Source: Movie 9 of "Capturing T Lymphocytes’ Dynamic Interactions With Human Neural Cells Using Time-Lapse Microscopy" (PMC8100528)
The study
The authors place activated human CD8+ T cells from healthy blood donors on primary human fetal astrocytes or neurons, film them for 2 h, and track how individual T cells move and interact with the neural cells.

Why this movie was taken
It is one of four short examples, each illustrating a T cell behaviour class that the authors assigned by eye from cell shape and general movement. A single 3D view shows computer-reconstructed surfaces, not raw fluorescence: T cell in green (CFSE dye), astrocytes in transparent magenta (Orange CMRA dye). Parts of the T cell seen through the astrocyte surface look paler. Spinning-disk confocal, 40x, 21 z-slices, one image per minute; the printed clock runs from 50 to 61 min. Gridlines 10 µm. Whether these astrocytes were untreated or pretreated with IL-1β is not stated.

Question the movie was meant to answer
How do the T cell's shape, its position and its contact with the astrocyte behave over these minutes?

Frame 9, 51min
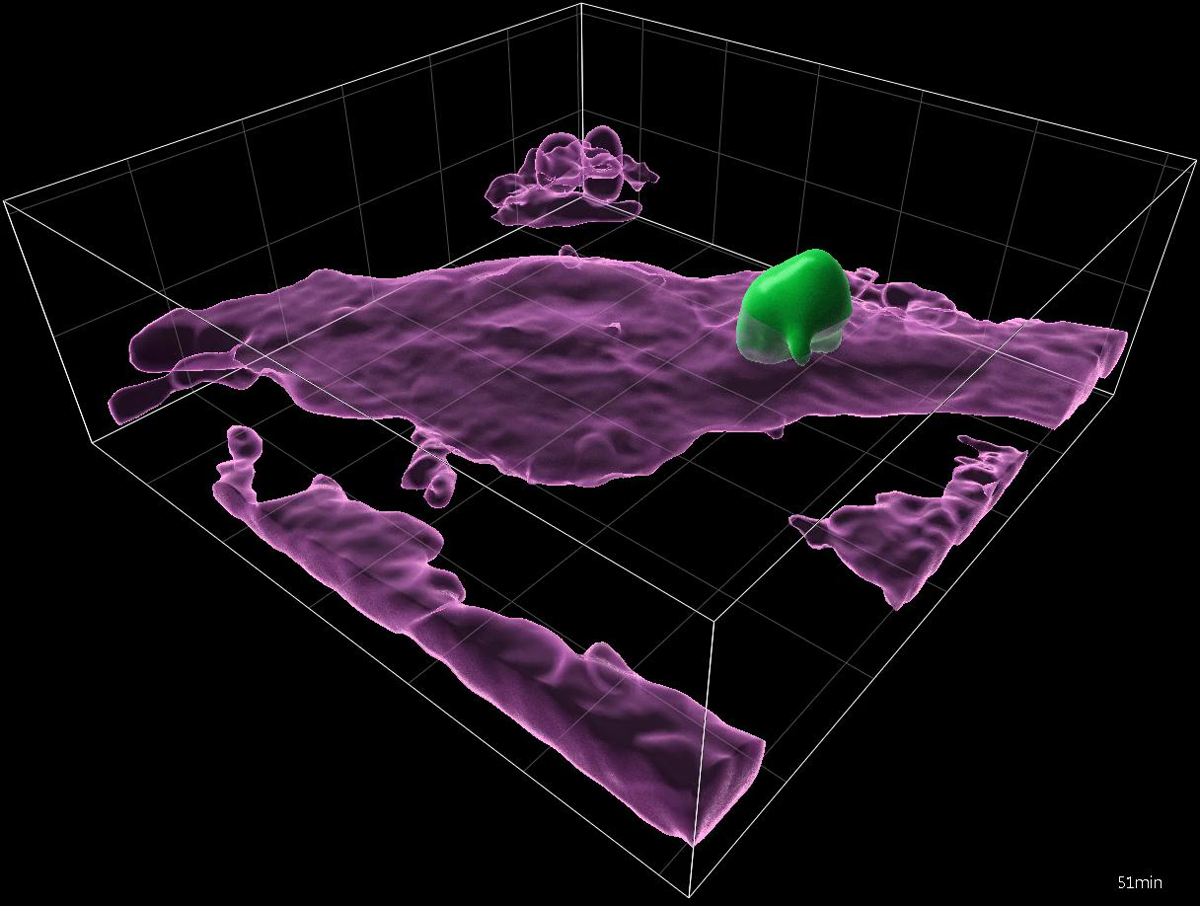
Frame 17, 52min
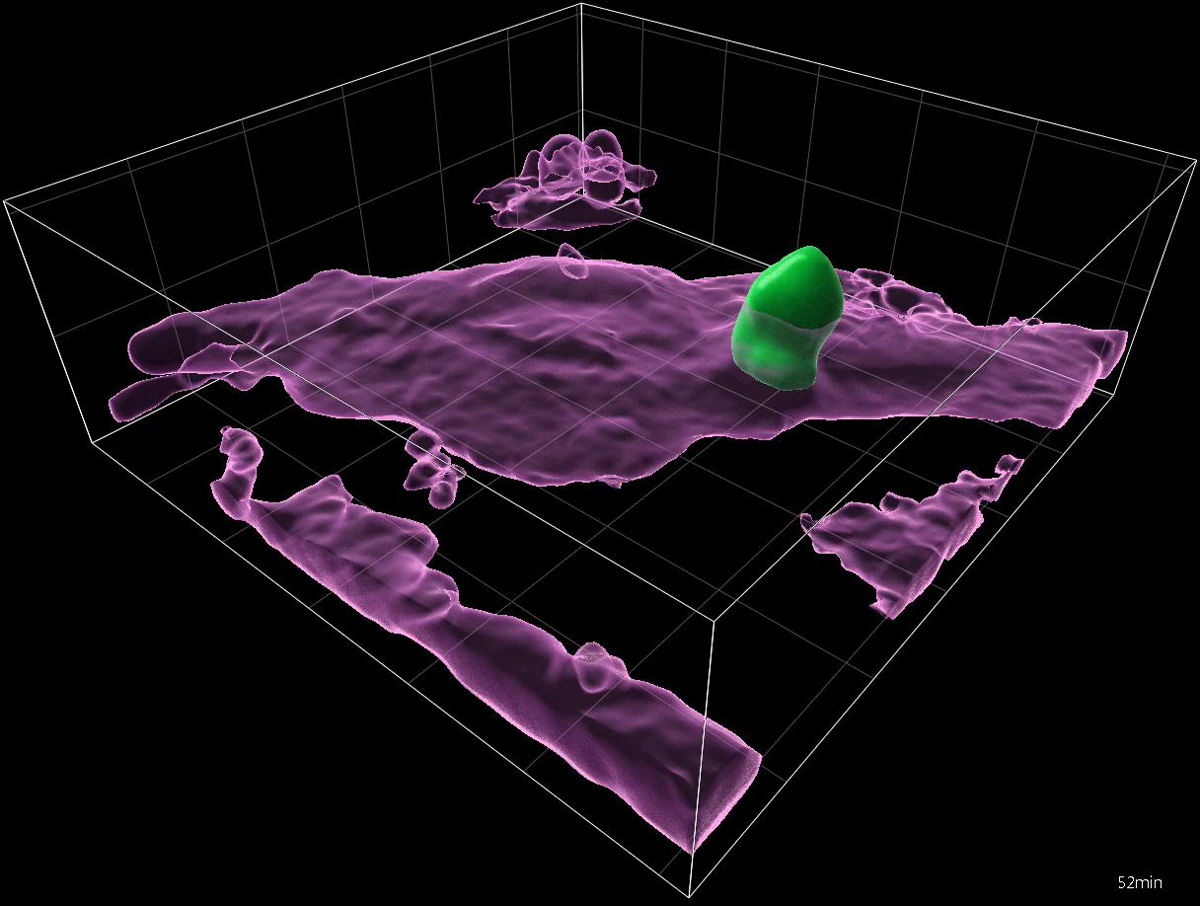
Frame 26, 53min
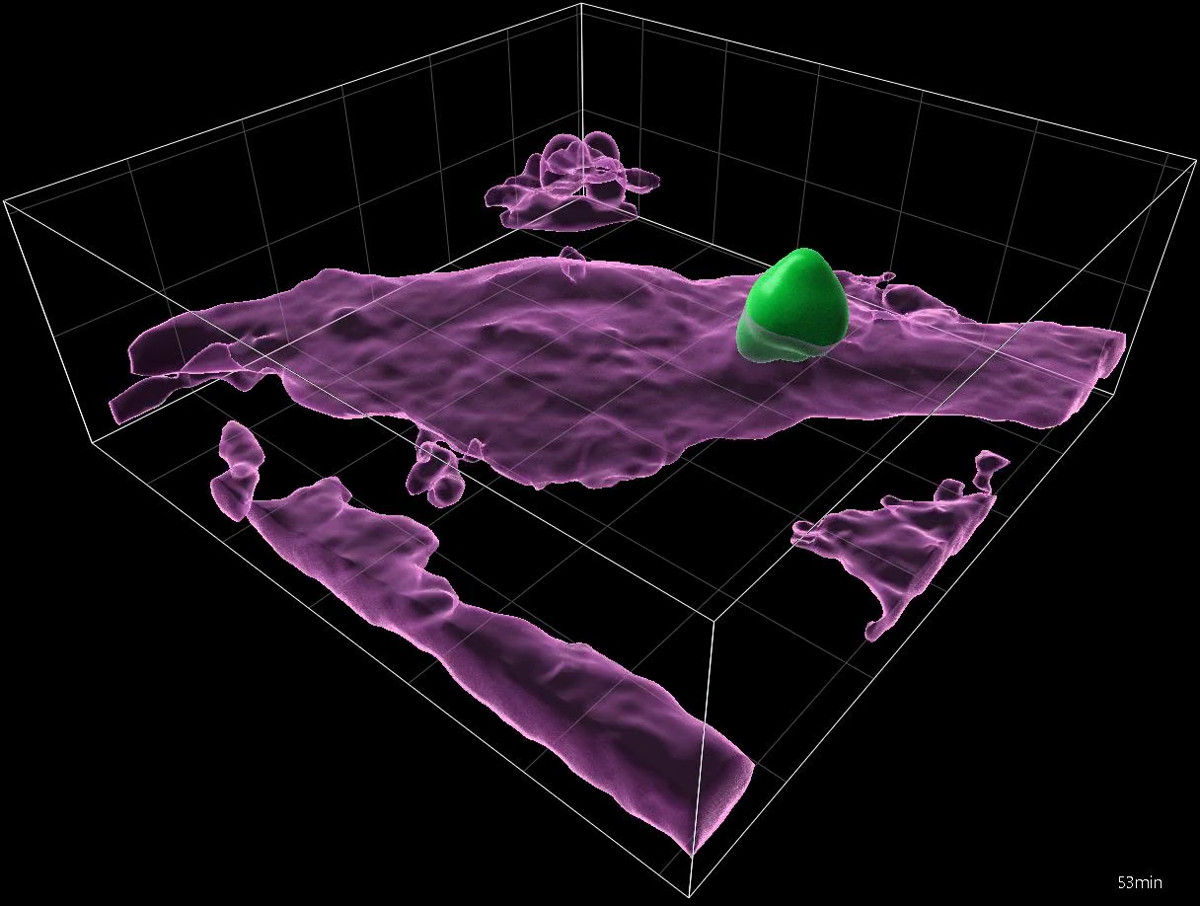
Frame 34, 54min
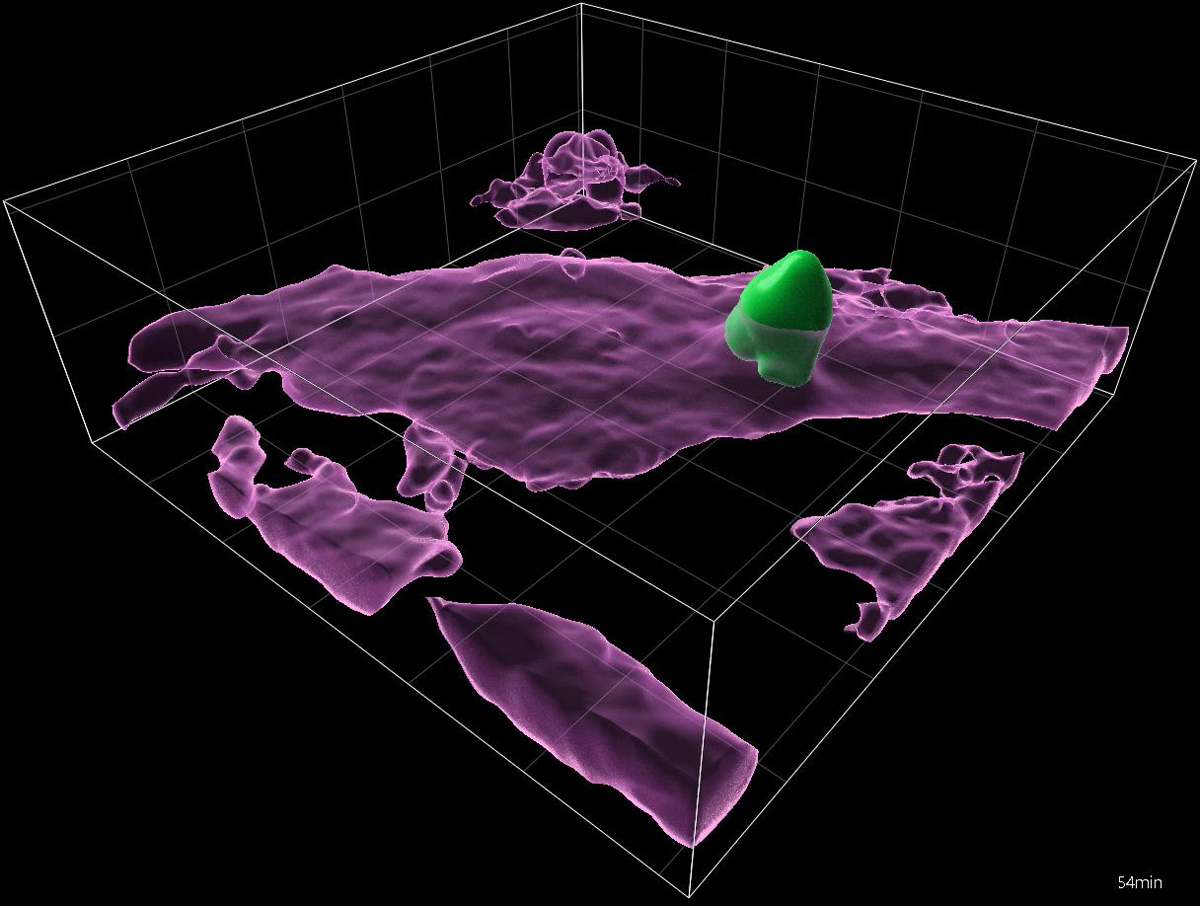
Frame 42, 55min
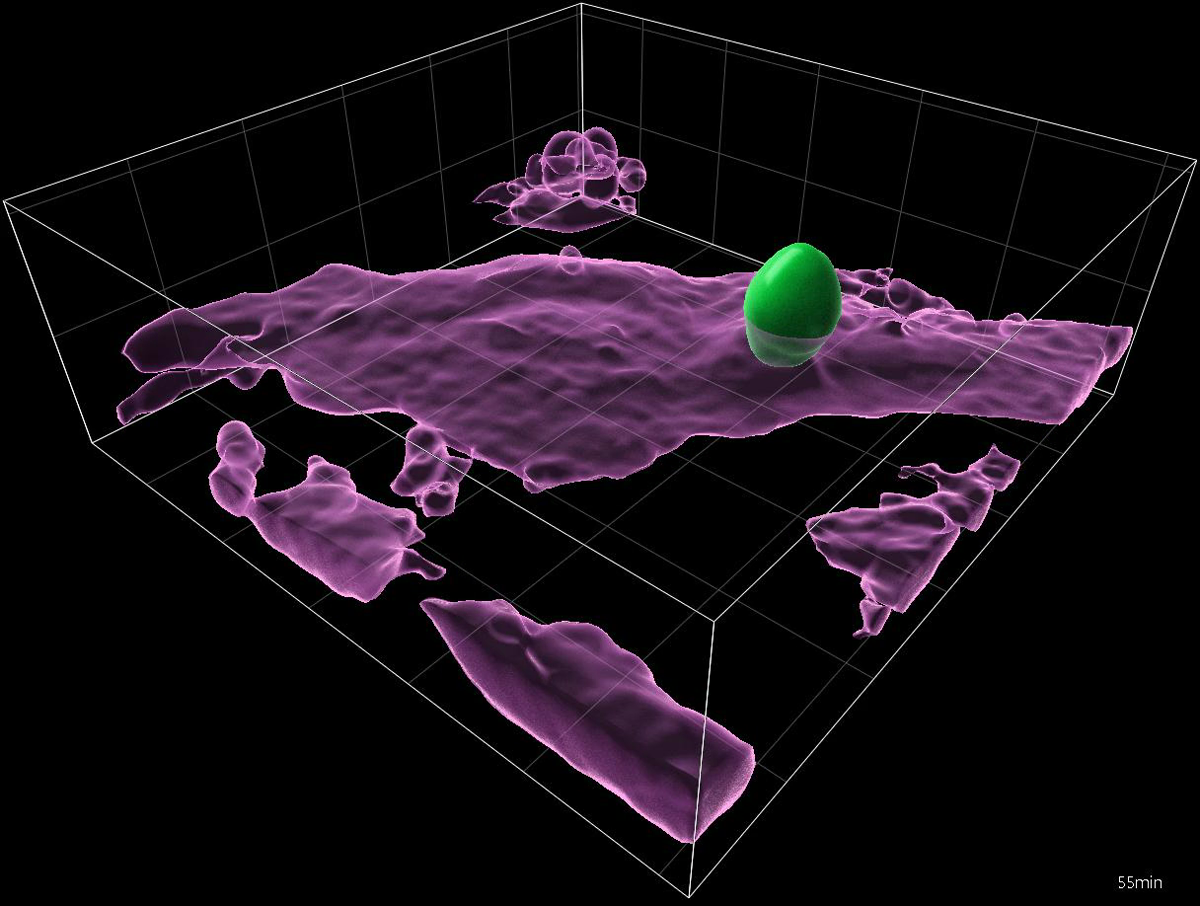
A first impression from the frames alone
Every distinct T cell protrusion forms in the astrocyte-overlapped half; the free top makes none. Seen: the finger at 51 min, the lobe at 52, the fork at 54, the lobe at 57-58 and the bumps at 59 all arise from the base. The top only sharpens into a cone or swells into a dome, and it barely moves. Known: unpolarised blebbing or searching T cells can protrude over much of their surface. Inference: contact with the astrocyte may switch on protrusion locally through integrin or receptor signalling, making the cell polarised by contact although it does not crawl. A single viewing angle could hide protrusions on the far side.

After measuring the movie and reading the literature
Poking T cell protrudes mostly at its base
In the one "poking" T cell filmed, six of six protruding time points show lobes or a finger on the lower, astrocyte-side half while the top stays smooth, which is close to how the authors define this class; other T cells resting on astrocytes show no such bias, so touch alone does not explain it.

The tests that would settle the cause cannot be run here: there is one poking cell, one view, no raw channels, no inert surface and no actin marker. What follows is a description of that cell.

The cell sits on an astrocyte for 12 images. At six of them it bears a lobe or finger, always on the lower half of the silhouette. The lower outline is more indented than the upper at 12 of 12 time points at three thresholds; in two round and two dancing cells this is so at only 6-8 of 11. Variation in radius about a common centre is twice as large below as above. The measure can see protrusions at the top, since dancing cells give upper solidity down to 0.77.

Several results narrow the claim. The finger at 51 min is opaque and crosses the overlap line, so at most five of six protruding time points fit the 'overlapped half'. Measured about the cell's own centroid the bias is modest (6.7 and 5.0 pixels), and the top, although smooth, changes shape about three times as much as a round cell. At the strictest threshold lobed and compact images no longer separate cleanly. Overlap in the picture is not contact, and the far side is hidden.

The proposed cause, contact switching on protrusion, is not supported. Two of two round cells, a class described as stably interacting with astrocytes, form none. Two of two dancing cells are irregular in both halves without basal bias. Contact alone is thus not sufficient, though contact was not measured in any movie. A receptor-dependent version remains possible: blocking MHC class I reduces the poking fraction (Fig. 6G), but that figure does not show where protrusions arise. A cell trying to pass under the monolayer is an equal alternative (inference).

The source paper already says that poking cells push pseudopods through and underneath astrocyte membranes, and Fig. 3A prints this cell. The example was chosen to show basal protrusion. Figs 1, 2, 4, 5 and 6 plot set-up, tracks and class proportions, not protrusion position. The nearest outside result opened is the review of invadosome-like protrusions from the bottom of T cells on endothelium, smaller and shorter-lived. What is left as new is the contrast with a smoother top, in one cell. It is ordinary.

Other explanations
1. Contact by itself switches on protrusion. For: blocking MHC class I lowers the poking fraction (Fig. 6G); contact-face protrusions are known on endothelium. Against: 2 of 2 round cells, a class the paper says keeps stable interactions, make none; 2 of 2 dancing cells are irregular in both halves with no basal bias, and one moves its top far more than its base (72.5 and 9.9 px/min, the other 47.9 and 35.1). Contact was not measured directly in any of them. About 10% as a general rule; a receptor- or state-dependent form about 35% and compatible with the best explanation.
2. Cell held by its own front-down polarity while trying to pass under the monolayer. For: paper reports gliding under astrocytes. Against: no net advance here. About 35%, compatible with the best explanation; untested.
3. Optics, surface smoothing or viewing angle. For: isosurface only, 20 um stack, far side hidden. Against: structure at the top of dancing cells is resolved in the same kind of render. About 15% as main cause; thin filopodia could be missed.
4. Bleed-through or thresholding between the two surfaces shaping the base. Cannot be tested without raw channels; about 10%.

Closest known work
PMC8100528 (source, opened): nearest. Same cell and the same behaviour defined in words; what remains is only the unstated comparison with the smoother top, in one cell.
PMC4657048 (review, opened): invadosome-like protrusions from the bottom of T cells into endothelium, 0.2-1 um deep, about 20 s, needing LFA-1, WASp and Src. Same contact-face direction; differs in target cell, size and duration.
PMC9434874 (opened at matching passages): same lab, same classes on IL-27-treated astrocytes; no protrusion map in those passages.
PMC12265740 (opened, abstract only): protrusions cover T cells; signalling proteins rearrange in them on contact.
PMC6599028 (not opened, abstract seen): invadosome-like F-actin protrusions at the immune synapse.
PMC3324627 (tried, unavailable).

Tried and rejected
My earlier statement that dancing cells 'do the opposite' was withdrawn: their shape is irregular in both halves. 'Top as still as a round cell' was withdrawn: true for apex position, not for shape. Dome-registered profile dropped because it favours a still top. First segmentation lost pale base areas, replaced and rerun at three thresholds. For round and dancing cells the common-centre figures mix in whole-cell motion, so only own-centroid figures are compared. Movies 3 and 4 viewed for a second poking cell: base and top cannot be separated. Scanning cells not measured, they merge. No micron conversion, because of perspective. Searches found no paper mapping both faces of T cells on astrocytes.

